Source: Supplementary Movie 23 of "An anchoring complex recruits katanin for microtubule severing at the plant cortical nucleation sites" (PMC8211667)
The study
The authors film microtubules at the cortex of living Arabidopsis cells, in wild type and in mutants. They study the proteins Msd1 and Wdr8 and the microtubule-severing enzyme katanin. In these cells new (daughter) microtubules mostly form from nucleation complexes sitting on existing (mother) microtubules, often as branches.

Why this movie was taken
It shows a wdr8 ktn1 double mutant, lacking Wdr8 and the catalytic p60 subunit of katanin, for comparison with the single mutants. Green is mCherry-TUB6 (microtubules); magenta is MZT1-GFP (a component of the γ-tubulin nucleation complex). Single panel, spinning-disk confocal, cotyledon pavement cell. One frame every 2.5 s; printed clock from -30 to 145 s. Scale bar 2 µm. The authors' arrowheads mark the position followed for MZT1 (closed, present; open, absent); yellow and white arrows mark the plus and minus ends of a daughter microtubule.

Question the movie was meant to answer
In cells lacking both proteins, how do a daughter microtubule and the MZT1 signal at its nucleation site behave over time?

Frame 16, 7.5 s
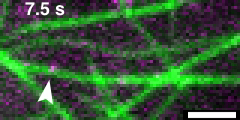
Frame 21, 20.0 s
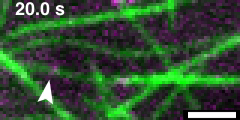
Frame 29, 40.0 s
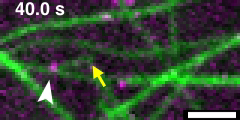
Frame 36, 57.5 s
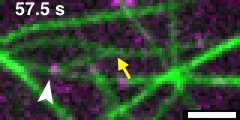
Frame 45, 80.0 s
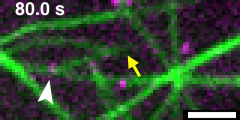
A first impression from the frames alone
The reverse order of release: a microtubule seems to leave while its MZT1 complex stays. Seen: from the first frame, bright tubulin begins at or just beside the older MZT1 spot. From about 22.5 s its near edge moves away toward the junction, and by 57.5 s the brighter stretch lies beyond it, roughly 3.5 µm in 35 s. A compact MZT1 spot stays put. Inference: the minus end of a microtubule left a complex that remained on the mother. The followed daughter did the opposite: MZT1 went first and the minus end then retreated. Two release orders in one katanin-null, Wdr8-null cell would mean that two bonds can fail independently, complex to daughter and complex to mother. Wdr8 loss might mainly weaken the first. Caveat: the bright microtubule may never have been capped by this complex and its end may only have lain beside it.

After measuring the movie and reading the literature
A passing microtubule end mistaken for a release
In this one event, a shrinking microtubule end that looks as if it is leaving a stationary nucleation complex had already travelled about 4 µm to reach it and went past, so the movie gives no evidence that the complex released a microtubule.

Limits first. This is one event in one cell, no marker tells which microtubule end is shrinking, and one control movie went against a simple 'ends pass harmlessly' rule.

The first reader saw bright tubulin begin beside an older, stationary MZT1 spot and then move away, and proposed that a minus end had left a complex that remained on its mother. The spot does stay, and the edge does move about 4 µm beyond it.

The proposed refutation was a kymograph showing the edge did not begin at the spot. It does not. The edge enters from the left end of the strand at clock 10-15 s, passes the newly landed followed complex, covers about 3.9 µm, and reaches the older spot at about 20 s. Fits from the two sides give 21.1 and 19.8 s; the bootstrap difference, -4.8 to +1.6 s, allows a pause of a frame but needs none. Both MZT1 spots in its way (2 of 2) remain.

If the complex had released its microtubule, the extra tubulin on its right should have disappeared. Cross-profile fits put that step at 408 before the sweep and 352-422 in four blocks after it, with overlapping intervals. The same method, applied to the followed daughter, recovers a true release: the drop starts at its spot at frames 63-64, is absent to the left, and MZT1 vanishes with it. The likeliest reading is an unrelated bundled microtubule shrinking past a complex that keeps its own parallel daughter. The daughter's identity is inference.

Four measurements are less comfortable. The step was larger, 627, in frames 1-8, and fell before the sweep. What remains is only about 0.6 of the loss made by the passing microtubule. The edge slows near the spot, from about 20 to 5-7 µm/min. The bright junction interrupts the track. A hand-off of two filaments at the spot is therefore kept at a low probability.

Other movies are mixed. In wild type (Movie 11) a growing front crosses a bound MZT1 spot that stays at about 200-225 throughout. In ktn1 (Movie 21) the one measurable spot disappears as the end arrives. Movie 22 had no gradable passage. None of the three showed a release with the complex kept, though they were not scored exhaustively.

The paper plots the daughter path, not this strand, and scores release together with MZT1 loss. Release from a retained complex is reported for animal proteins in vitro. This movie adds no evidence for it, and the claim of two release orders in one cell should be dropped.

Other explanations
1. Minus end released from a retained complex (first reader), about 0.03. For: edge beside the spot from frame 1; MZT1 persists. Against: the edge comes in from the left end; the step survives; a true release in the same movie starts sharply at its spot.
2. Hand-off: one end stops at the spot as another microtubule leaves it, about 0.05. For: speed changes near the spot; the residual step is less than one microtubule; timing interval (-4.8 to +1.6 s) allows one frame of mismatch or more. Against: needs coincident events of similar size, and the step does not fall across the sweep.
3. Other causes or mixed overlap of several filaments, about 0.02. Global drift, bleaching or focus is against the moving, local edge.

Polarity, within the leading account: minus end, supported by tubulin fronts advancing right at x 192-234 in frames 10-21 and by the daughter growing right; plus end of an oppositely oriented microtubule, supported by the speed and by the paper's description of slow minus ends. Unresolved.

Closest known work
Nearest: PMC8211667 (source; passages opened): same movie and strand. It reports daughter release coupled to MZT1 loss and slow minus-end depolymerisation; it does not describe the passing end. Nothing new of biological weight is left, only the correction of a misreading.
PMC10940162 (passages opened): animal gamma-TuC in vitro, CAMSAP-driven release after which the same gamma-TuC can sometimes nucleate again. That is the order the first reader proposed; it differs in system and is not shown here.
PMC10095862 (review, passages opened): Msd1-Wdr8 tethers daughter minus ends to the gamma-tubulin complex; loss lets them detach. No retained-complex event in the passages read.
PMC10756542 (passages opened): SPIRAL2 binds and stabilises plant minus ends; context.
PMC9930161: abstract in search only, not opened.

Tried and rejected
First kymograph path missed the strand; redone on ridge positions. Speed fit at x 189-231 by position on frame gave a nonsense value (-0.3); replaced by time on position. Speed in x 27-60 cannot be fitted, as it drops within about one frame.
Withdrawn from my first draft: that passing ends repeat in 2 of 2 movies. In Movie 21 the MZT1 spot at path 143 fell from 223 (frame 57) to 105 (59) and 67 (61) just as the end arrived (frames 53-58), so it counts against a harmless passage there; the later sweep is arrow-covered near the spot at path 102. Movie 11's falling edge passes while its MZT1 is only arriving; only the later growing front is a clean passage. Movie 22 kymographs gave no gradable passage. Also narrowed: the retained step is not a full single-microtubule step.

